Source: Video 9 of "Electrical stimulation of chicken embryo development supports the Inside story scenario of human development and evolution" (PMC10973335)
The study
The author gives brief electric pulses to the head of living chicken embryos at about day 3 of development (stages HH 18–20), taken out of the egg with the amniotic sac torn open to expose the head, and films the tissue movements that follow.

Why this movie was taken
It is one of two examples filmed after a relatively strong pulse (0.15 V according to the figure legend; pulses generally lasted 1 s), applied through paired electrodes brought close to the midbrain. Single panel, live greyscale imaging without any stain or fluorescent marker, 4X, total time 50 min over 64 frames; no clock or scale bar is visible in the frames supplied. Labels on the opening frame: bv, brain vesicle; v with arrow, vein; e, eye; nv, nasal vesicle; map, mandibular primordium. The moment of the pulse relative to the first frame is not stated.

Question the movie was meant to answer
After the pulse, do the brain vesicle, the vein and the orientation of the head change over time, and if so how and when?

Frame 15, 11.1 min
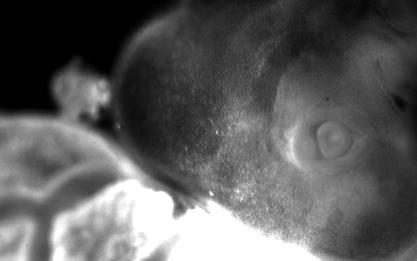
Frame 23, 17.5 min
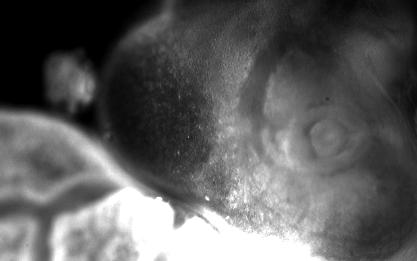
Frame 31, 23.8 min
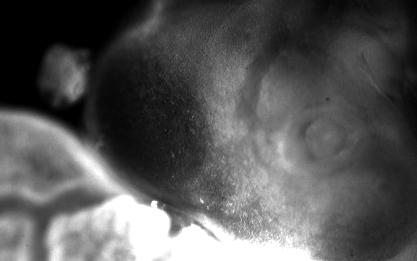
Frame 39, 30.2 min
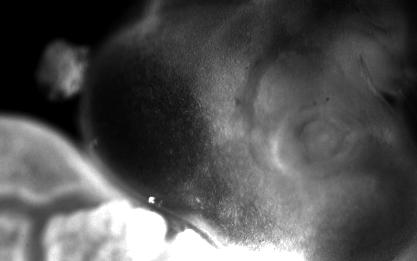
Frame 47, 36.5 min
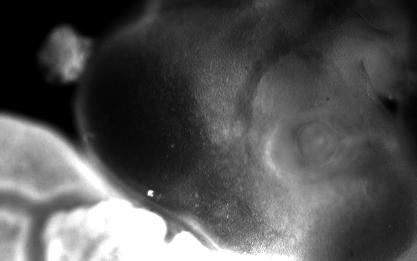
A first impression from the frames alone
Head angle reverses while the brain vesicle outline stays expanded. Seen: the face swings toward the chest and the cleft closes until about 21-24 min. The turn then reverses and the cleft reopens, but the outer vesicle wall never retreats and edges outward again late. If one pressure rise drove both flexion and dilation, both should relax together. Inference: flexion may be an active or elastic bending of the head axis (contractile tissue, neck or trunk tension), while vesicle size depends on retained lumen fluid or a yielded wall that does not recoil. Residual roll of the dome is the main alternative.

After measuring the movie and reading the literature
Chick head unbends while brain outline stays enlarged
In one pulsed chick embryo the head bent forward about 7 degrees and then fully unbent while the visible edge of its swollen brain did not draw back, but the head also appeared to turn in depth, so this does not show that the brain kept its volume.

First, what could not be tested: brain volume, lumen pressure and contraction were not measured in this movie, and there is no sham twin. The one other movie able to test a repeat, Video 11, came out against it. The finding is therefore one projected view of one embryo.

In that view the separation is real. The first eight frames are one repeated still. From frame 9 the face turns toward the chest by 7.0 degrees, peaking at frame 29 (22 min), and returns to +0.5 degrees (95% -0.3 to 1.45) by the end. A synthetic out-and-back turn was recovered within 0.1 degree. The cleft beside the mandibular primordium closes and reopens. The wall-to-lens distance rises 13%, 216 to 243 px by frame 37, then stays at 241-244 px while the face turns back. The late outward edging is only about 1% relative to the lens, and I do not trust it.

The vein is widest around frames 21-25, the angle peaks at 29 and the outline saturates near 33-37. One fading drive acting on parts with different relaxation times would give this order, so a separate active bending force is not required. It is not excluded either.

A held outline is not held volume. A bead at the lower rim at frames 25-30 ends about 20 px inside it, so new surface has come into view there. The lens is seen differently at the end. Stretch in the central vesicle rises to +7.8% and returns to +0.7%, while the face patch also stays about 9% enlarged. On the other side, a patch 20 px nearer the wall keeps about 12% horizontal stretch, although the wall crosses it early, and a wall bead appears by eye to stay on the rim. I favour turning in depth or lifting from the yolk, perhaps with slower vesicle relaxation.

In Video 11 the lens-wall distance rises then falls along most rays (225, 242, 208 px; 245, 258, 248 px), though two forebrain-side rays lengthen. Video 8 never reverses. Bleeding Video 12 turns back with shrinkage, and unstimulated Video 19 drifts about 4 degrees, so settling may contribute.

The source paper reports the reversal and vein change in Video 9 but says the head constricts as flexure reverts, and its model gives a straight angle-size relation. Fig 6a does not plot the outline over time. Fluid-like, pressure-driven chick hindbrain expansion is known (PMC7618324). Volume imaging with lumen pressure, in pulsed and sham embryos, would decide.

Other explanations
1) Mainly retained volume with fast recovery of angle, 0.25. For: wall-lens plateau, wall bead by eye at the rim, order vein, angle, outline. Against: lower bead leaves the rim, central stretch is lost, 0 of 1 repeat. Untested: volume. 2) Flexion as active contraction independent of pressure (first reader's inference), 0.1. For: angle and outline separate. Against or neutral: nothing here reports contraction; the vein narrows as the angle recovers; one fading drive acting on parts with different relaxation times gives the same separation; bleeding alone gave a turn back with shrinkage (Video 12). Untested: blocking contraction. 3) Drift or tracking error for the angle, under 0.05: synthetic control closes to 0.03 deg and a dark dust dot stays fixed in the frame while tissue moves. 4) Electrical tissue contraction competing with heart-driven dilation: in the paper's model tension lifts the head and also shrinks vesicles, so it does not predict a held outline. 5) Settling after preparation: unstimulated Video 19 drifts about 4 deg in what its caption calls the retrograde direction, so part of the recovery here could be settling.

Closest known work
PMC10973335 (source, opened): same movie and reversal; differs in saying that dilation and angle revert together, with no plot of one against the other for this movie. PMC7618324 (opened at passages) is the nearest other paper: chick brain expansion driven by lumen pressure, dorsal hindbrain more fluid than spinal cord, viscoelastic Maxwell model. It fits a wall that does not recoil, but concerns about HH10-15 hindbrain, with no pulse and no flexure reversal. PMC9674774 (search listing only): nose morphogenesis, not tested. What is left as new is only that, in one embryo's projected view, outline and angle do not return together. Five searches found nothing closer, and papers outside the open collection were not reachable.

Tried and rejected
Circle fits to the outline gave unstable radii (63 to 161 px) because little arc is visible. Ray tracing of the wall failed where debris or yolk touches it, so row ridges were used, and row 100 is unreliable up to about frame 37. Automatic cleft area was contaminated by dark background in the closed phase, so the cleft was judged by eye. Row-85 vein width was not used for peak time. Video 12 rotation totals include large frame jumps and are qualitative only. Video 11 rays are fixed in direction on a turning head: rays at 0 to 45 deg rise and fall back, but those at -60 and -90 deg, toward the forebrain side, end longer than they began (128 to 142, 120 to 152 px).

